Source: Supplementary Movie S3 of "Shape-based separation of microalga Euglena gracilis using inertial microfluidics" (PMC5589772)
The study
The authors pump a dilute suspension (about 100,000 cells/mL) of the single-celled microalga Euglena gracilis (strain Z, NIES-48) through a PDMS device and ask whether cell shape affects where cells travel. Cultured cells range from nearly spherical to elongated (length-to-width aspect ratio 1 to 7). The device has an inlet, a straight channel 40 µm wide, 90 µm high and 4.2 cm long, a gradually widening region, and five outlets, each leading to a serpentine flow resistor.

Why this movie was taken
It records cells at one outlet; a companion movie covers outlets 1 and 2. The printed label O3 marks outlet 3, the middle of the five. Q=300 µL/min is the flow rate (Reynolds number 77). Single-panel greyscale high-speed microscopy, no fluorescent marker described; exposure 1 µs. Flow is presumably left to right, into the outlet. Frame rate, real-time interval and scale are not given.

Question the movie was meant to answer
What shapes of cells appear at outlet 3, and which of them enter it?

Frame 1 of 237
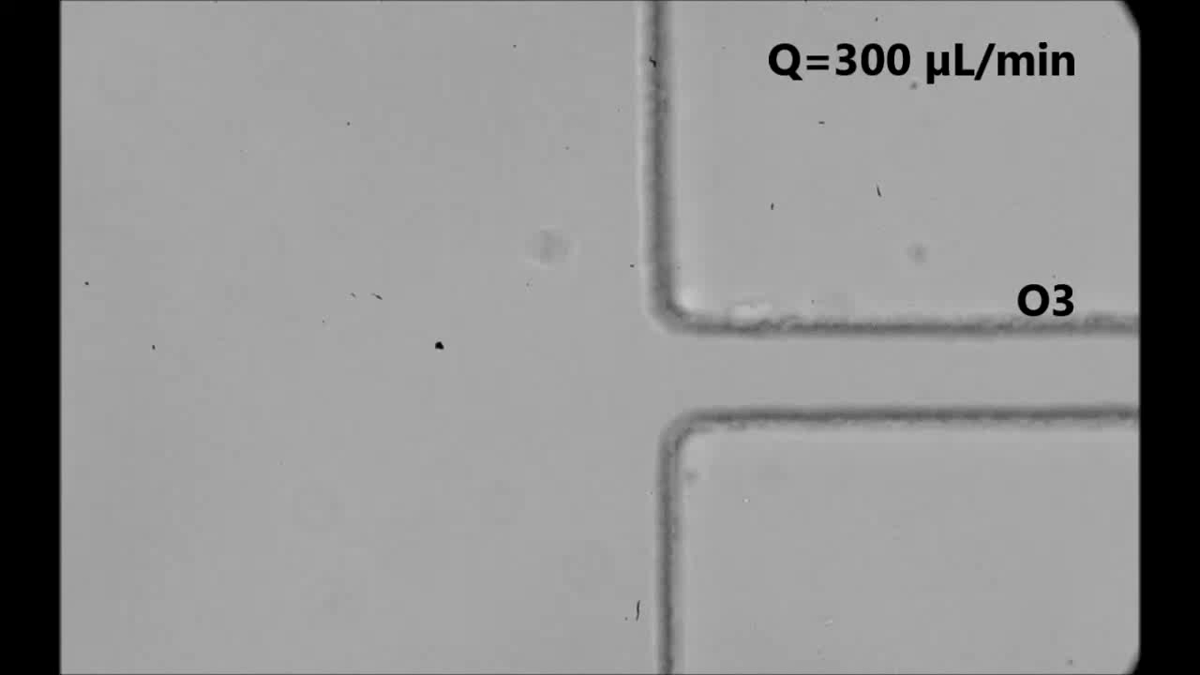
The system is a population of *Euglena gracilis*, single-celled algae whose shape is set by the pellicle, a coat of interlocking protein strips beneath the plasma membrane, backed by microtubules. Because the strips can slide, a cell can round up or stretch out, and shape also varies with growth and physiological state, giving the culture's range from near-spheres to slender spindles. Euglena normally swims with its flagellum at roughly 0.1 mm/s, but 300 µL/min through the straight channel works out to an average of about 1.4 m/s, so steering by swimming should be negligible and the cells travel essentially as passive bodies. In other inertial devices, lift from shear and from the walls pushes particles to preferred positions, and elongated ones tumble, so their length sets how closely they approach a wall. The experiment asks whether shape alone sorts cells this way, with the widening region spreading small differences in position across five outlets.

At this moment no cell can be identified in the wide region or in the mouth of outlet 3. The small dark specks and faint blurred disc lack a clear Euglena outline and are probably debris. An empty view fits a dilute suspension, in which cells arrive intermittently, and says nothing yet about which shapes come here.

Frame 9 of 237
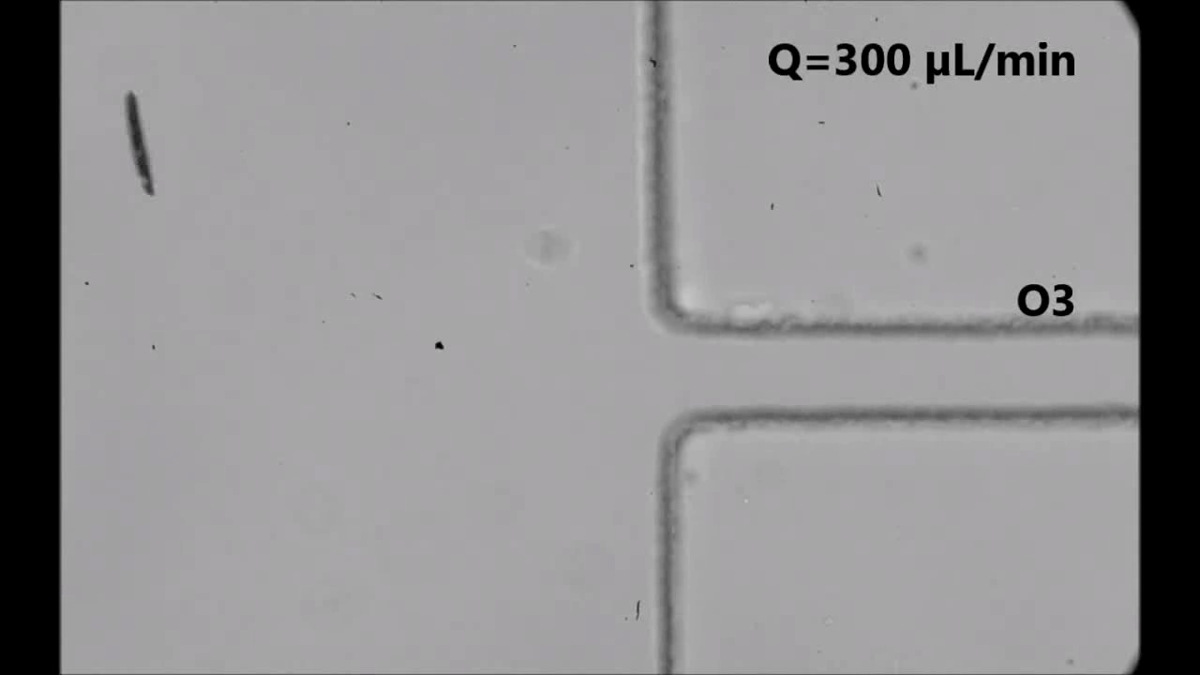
The flow delivers a first *Euglena*, a slender spindle about six to seven times longer than wide, near the elongated end of the culture's range. It advances broadside, its long axis almost across the stream, moving at a steady pace with no visible bending or rounding. That suits passive carriage, since a swimming cell would normally progress along its axis, and the pellicle is holding its shape over this brief passage.

The cell keeps nearly the same tilt throughout. In strong in-plane shear a rod should flip quickly through this crosswise position, so shear here is probably weak. The widening region may also have set the orientation: fluid that slows and spreads sideways tends to turn rods across the flow.

The cell enters well to one side of outlet 3's axis, opposite the dividing wall. Whether the converging flow will draw it into outlet 3 or it will leave by a neighbouring outlet is still open.

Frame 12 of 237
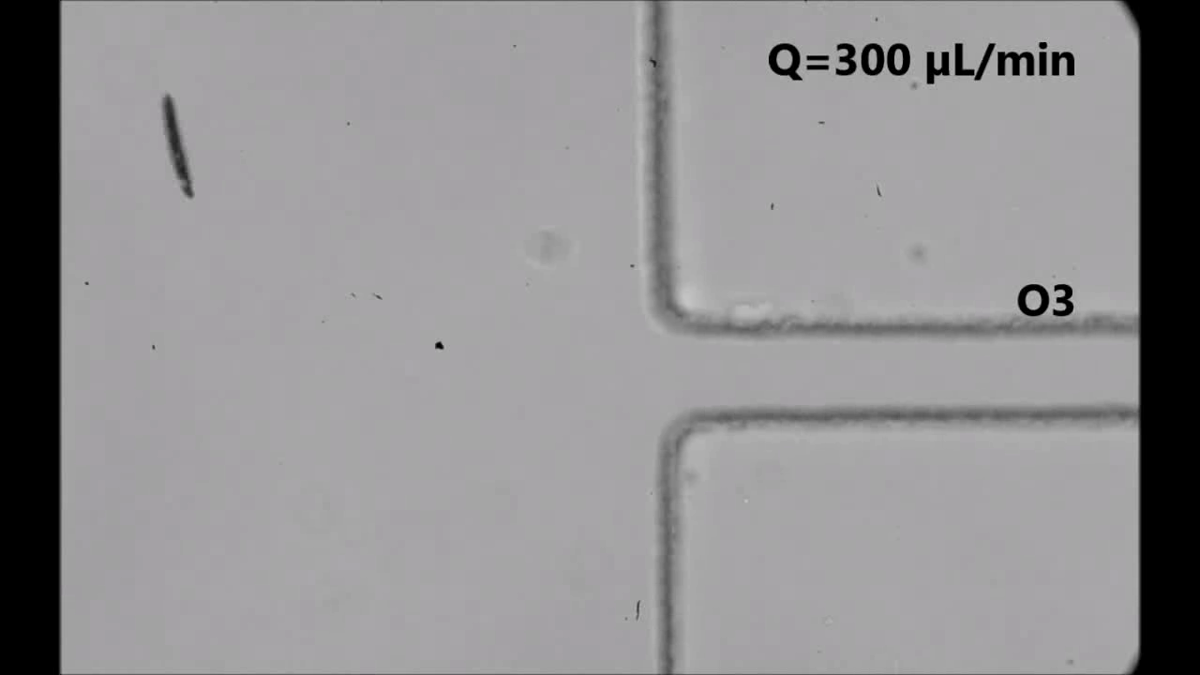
The flow keeps carrying the slender *Euglena* broadside, each frame taking it forward by roughly an eighth of its body length with no clear speeding up or slowing down. The cell also slips very slightly sideways toward outlet 3's axis, a shift close to the measurement limit. If real, it probably marks the edge of the fluid converging on the outlet. At its present slope this drift would not bring the cell to the mouth, so entry would need a much steeper inward path nearer the dividing wall.

The pellicle holds the same straight spindle, and the tilt changes by no more than about a degree, which again argues for weak in-plane shear here. The patchy interior is probably chloroplasts and paramylon, the cell's storage carbohydrate, and the narrower end nearer the outlet axis may be the tapered posterior, though no flagellum is resolved to confirm polarity.

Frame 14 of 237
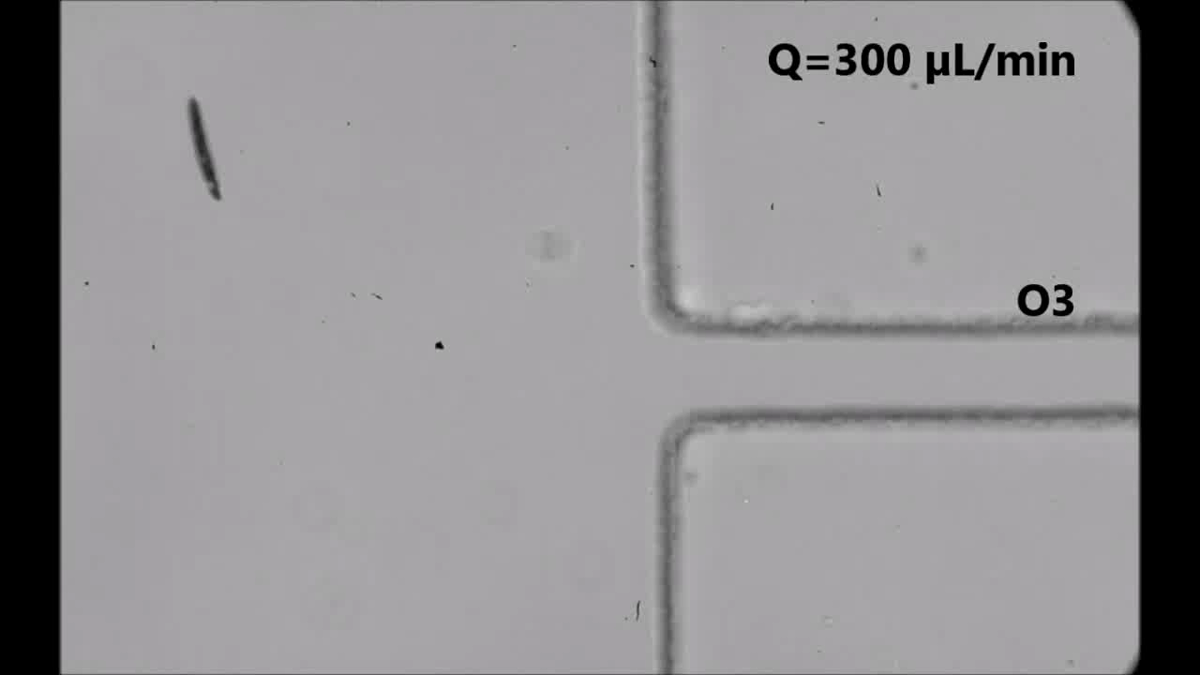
The slender *Euglena* is still being carried passively and broadside, moving about a quarter of its length at a roughly steady pace. Its inward slip toward outlet 3's axis has continued, about one part sideways for every ten forward, so the drift noted earlier is probably real. This fits streamlines beginning to bend toward the outlet, although the slope must become roughly four times steeper for the cell to reach the mouth.

The tilt has grown by perhaps one or two degrees, with the end nearer the outlet axis pulling slightly ahead. If this is more than measurement error, fluid on that side is moving marginally faster, as expected if the outlet draws it in, and the long cell body is reporting that small difference as a slow rotation. The pellicle keeps its spindle shape, with no sign of rounding or active bending. Which outlet the cell takes is undecided.

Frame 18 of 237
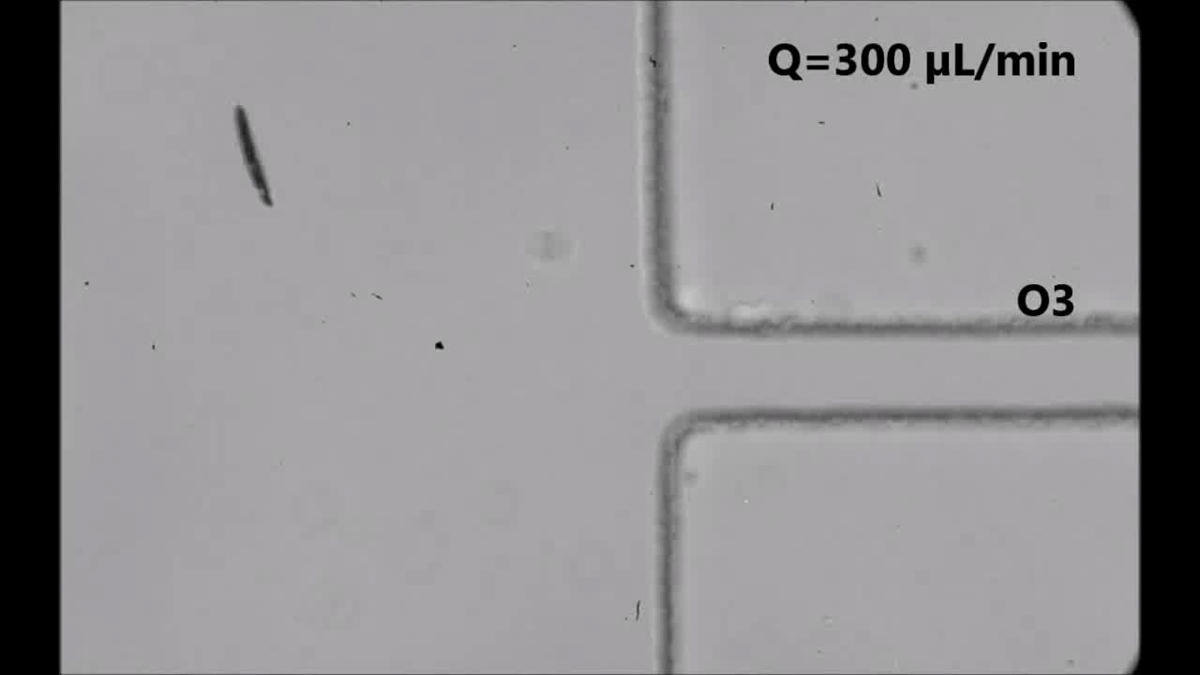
The flow is now visibly turning the slender *Euglena* as well as carrying it. Its end nearer outlet 3's axis has moved about a tenth to an eighth farther than the other end, so the tilt has grown by some three to four degrees, building steadily from frame to frame. This confirms the slow rotation suspected earlier. The body keeps its full projected length and stays straight, so the cell is probably pivoting in the plane of view as a rigid rod, with no sign of pellicle reshaping.

The simplest explanation is weak shear, with faster fluid on the side toward the outlet. Stretching flow toward the outlet could add to the turn, but the cell itself is not yet clearly speeding up: it covered nearly half a body length at its earlier pace. Active steering remains unlikely. Its inward drift is now perhaps one part in seven, and entry would still require a path about three times steeper.

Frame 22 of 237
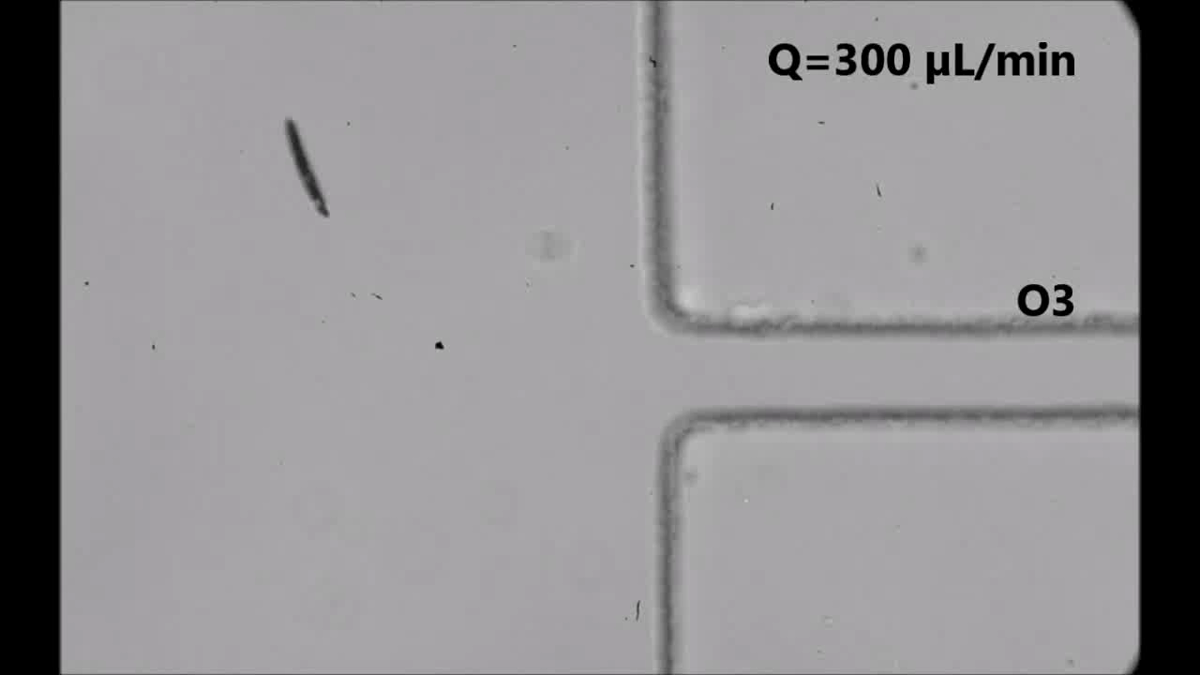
The converging flow is increasingly drawing the slender *Euglena* toward outlet 3, its sideways drift steepening to about one part in four or five. A straight line to the mouth would still need to be roughly twice as steep, so entry now looks more plausible but is not settled. The cell has covered about half a body length, with no convincing acceleration beyond the uneven steps between frames.

Its tilt has grown by another four degrees or so, again led by the end nearer the outlet axis. The path bends inward while the body turns the opposite way, bringing its long axis closer to the direction of travel. The cell is therefore not simply turning with its path. Faster fluid near the axis and stretching toward the outlet probably act together, so stretching deserves more weight than I gave it earlier. The pellicle keeps the spindle straight and at full length, consistent with passive rotation and no visible active bending.

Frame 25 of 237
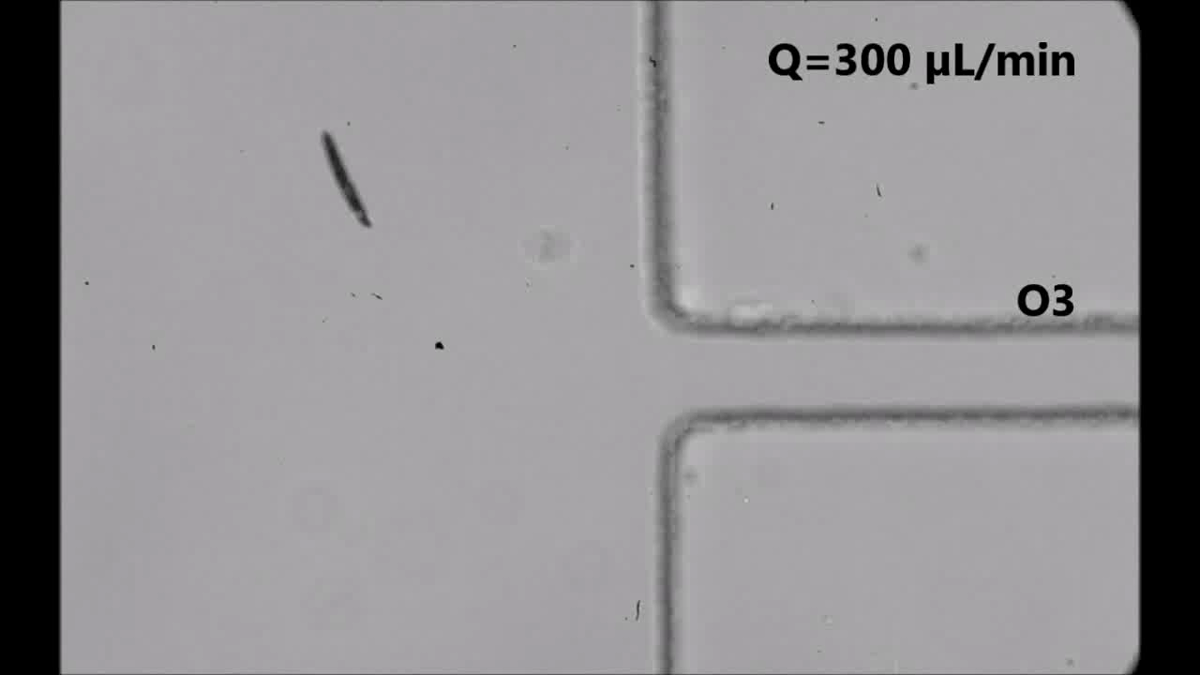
The flow is drawing the slender *Euglena* toward outlet 3 more strongly, with its path now sloping inward by about one part in three. A straight course to the mouth would still have to be about one and a half to two times steeper, so entry is increasingly likely but not settled. The cell covers about two-fifths of a body length in three frames, and successive steps seem to lengthen slightly. That may be the first hint that it is entering faster fluid, though the change is small enough to need confirmation.

Its tilt has grown by another four degrees, slightly faster than before, again with the end nearer the outlet axis leading. Stretching flow turns a crosswise rod faster as it leans over, so this fits stretching, but strengthening shear would look similar. The projected length is unchanged and the body stays nearly straight, suggesting that the pellicle is resisting these forces and the cell is turning passively rather than reshaping or steering.

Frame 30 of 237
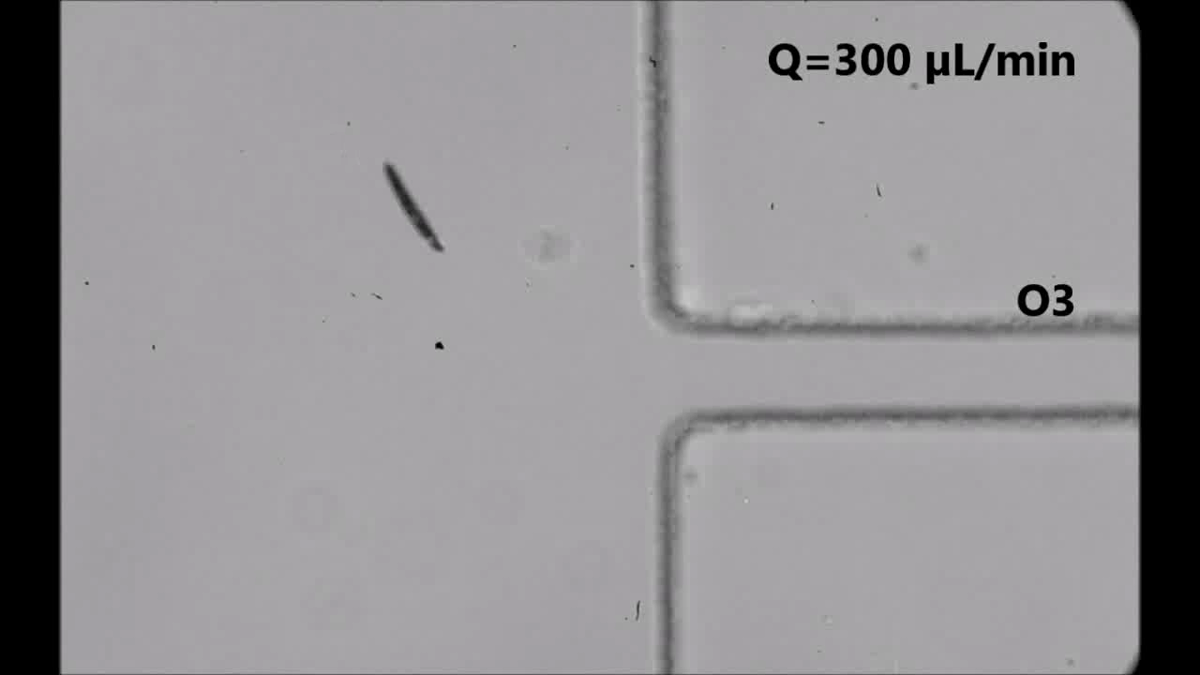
The converging flow keeps pulling the slender *Euglena* toward outlet 3, and entry is now likely. Its path slopes inward by a little over two parts in five, and a straight course that just clears the dividing wall's corner would need only slightly more. The cell covers about seven-tenths of a body length in five frames, slightly faster per frame than when it arrived, which supports the earlier hint that it is entering faster fluid.

The body turns another six or seven degrees at a roughly unchanged rate, leaving its axis about 35° from its direction of travel. The growing speed and inward slope along with this turn favour stretching flow, though shear probably still contributes. The pellicle keeps the length nearly constant, and a faint bow barely changes, so active bending is not evident.

A small pale patch persists near the leading tip. It could be the reservoir region at the anterior end or simply a chloroplast-free tail, so my earlier suggestion that this end is posterior should be treated as unresolved.

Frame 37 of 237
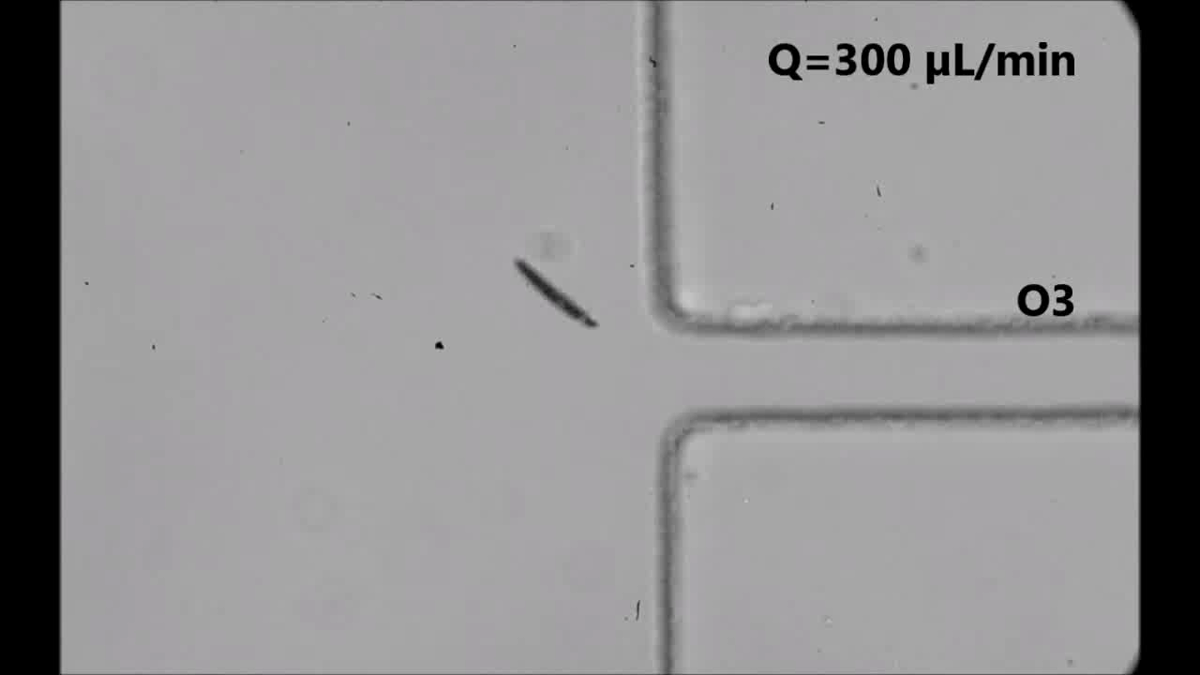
The converging flow is funnelling the slender *Euglena* into line with outlet 3. Over seven frames it travels about one and two-thirds body lengths, and its path steepens to about three parts inward for every five forward. Continuing this course would carry the whole body past the dividing wall's corner, so entry now looks almost certain, though it has not happened yet.

The cell's speed per frame rises, as expected where fluid squeezes into a narrower passage. The especially large last step may partly reflect uneven frame timing.

Its axis swings another 18° or so, ending within about 10° of its path, down from about 35°. Stretching flow aligns rods this way and now looks like the main cause, with shear probably contributing. The projected length stays constant and the slight bow persists, so the pellicle probably withstands the pull without measurable elongation.

Because this cell approached well off-axis, outlet 3 evidently draws on a strip of fluid wider than its mouth.

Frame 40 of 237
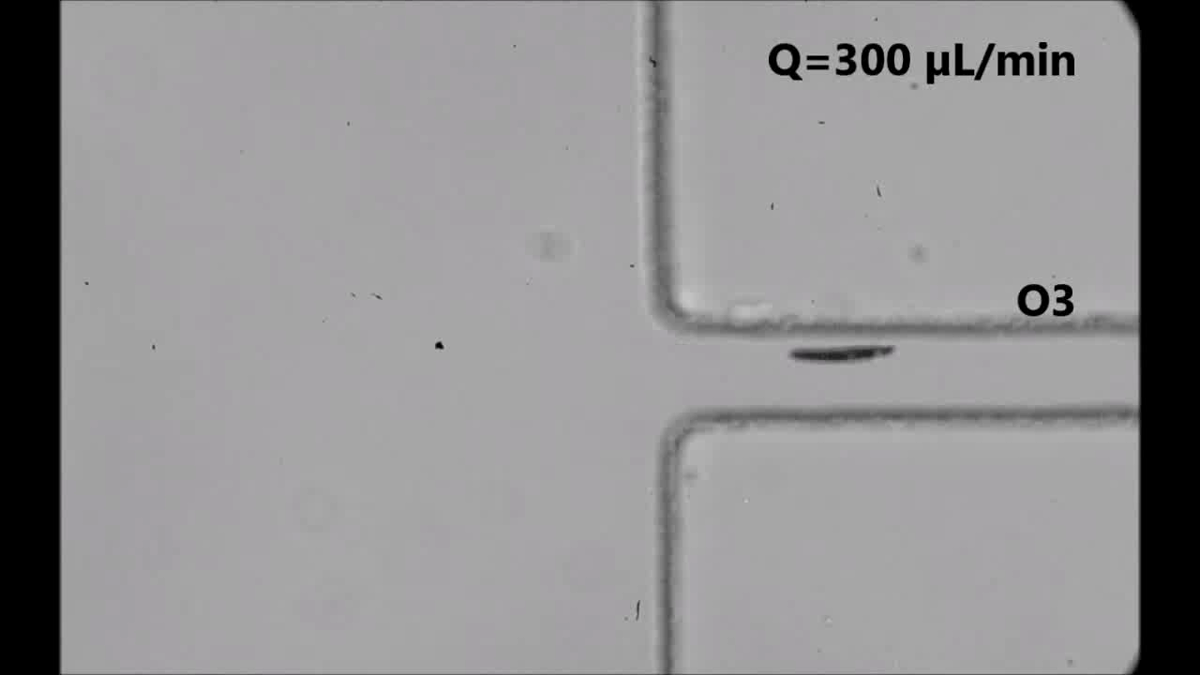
The converging flow carries the slender *Euglena* into outlet 3, settling its route: an elongated cell can enter the middle outlet. It rounds the dividing wall's corner and accelerates sharply, its successive steps growing from just under half a body length to about 0.7 and then 1.8 (the last partly lengthened by uneven frame timing), as expected where the same fluid squeezes into a narrow channel.

Stretching flow near the mouth probably brings the body into line with its path, and its axis swings about 40° in three frames. It goes slightly past alignment, so the leading end now tips a few degrees toward the nearer wall. Shear between slow wall fluid and faster central fluid would turn it that way, so shear probably takes over inside the channel.

The cell rides about a quarter of the channel's width from that wall, consistent with its off-axis approach. The pellicle keeps its length within a few percent. The slight bow, hollow toward the wall, is no deeper than before entry, only about 3% of the body length, so it is more likely the cell's natural curvature than flexing by the mouth's forces. One cell cannot show that outlet 3 selects by shape.

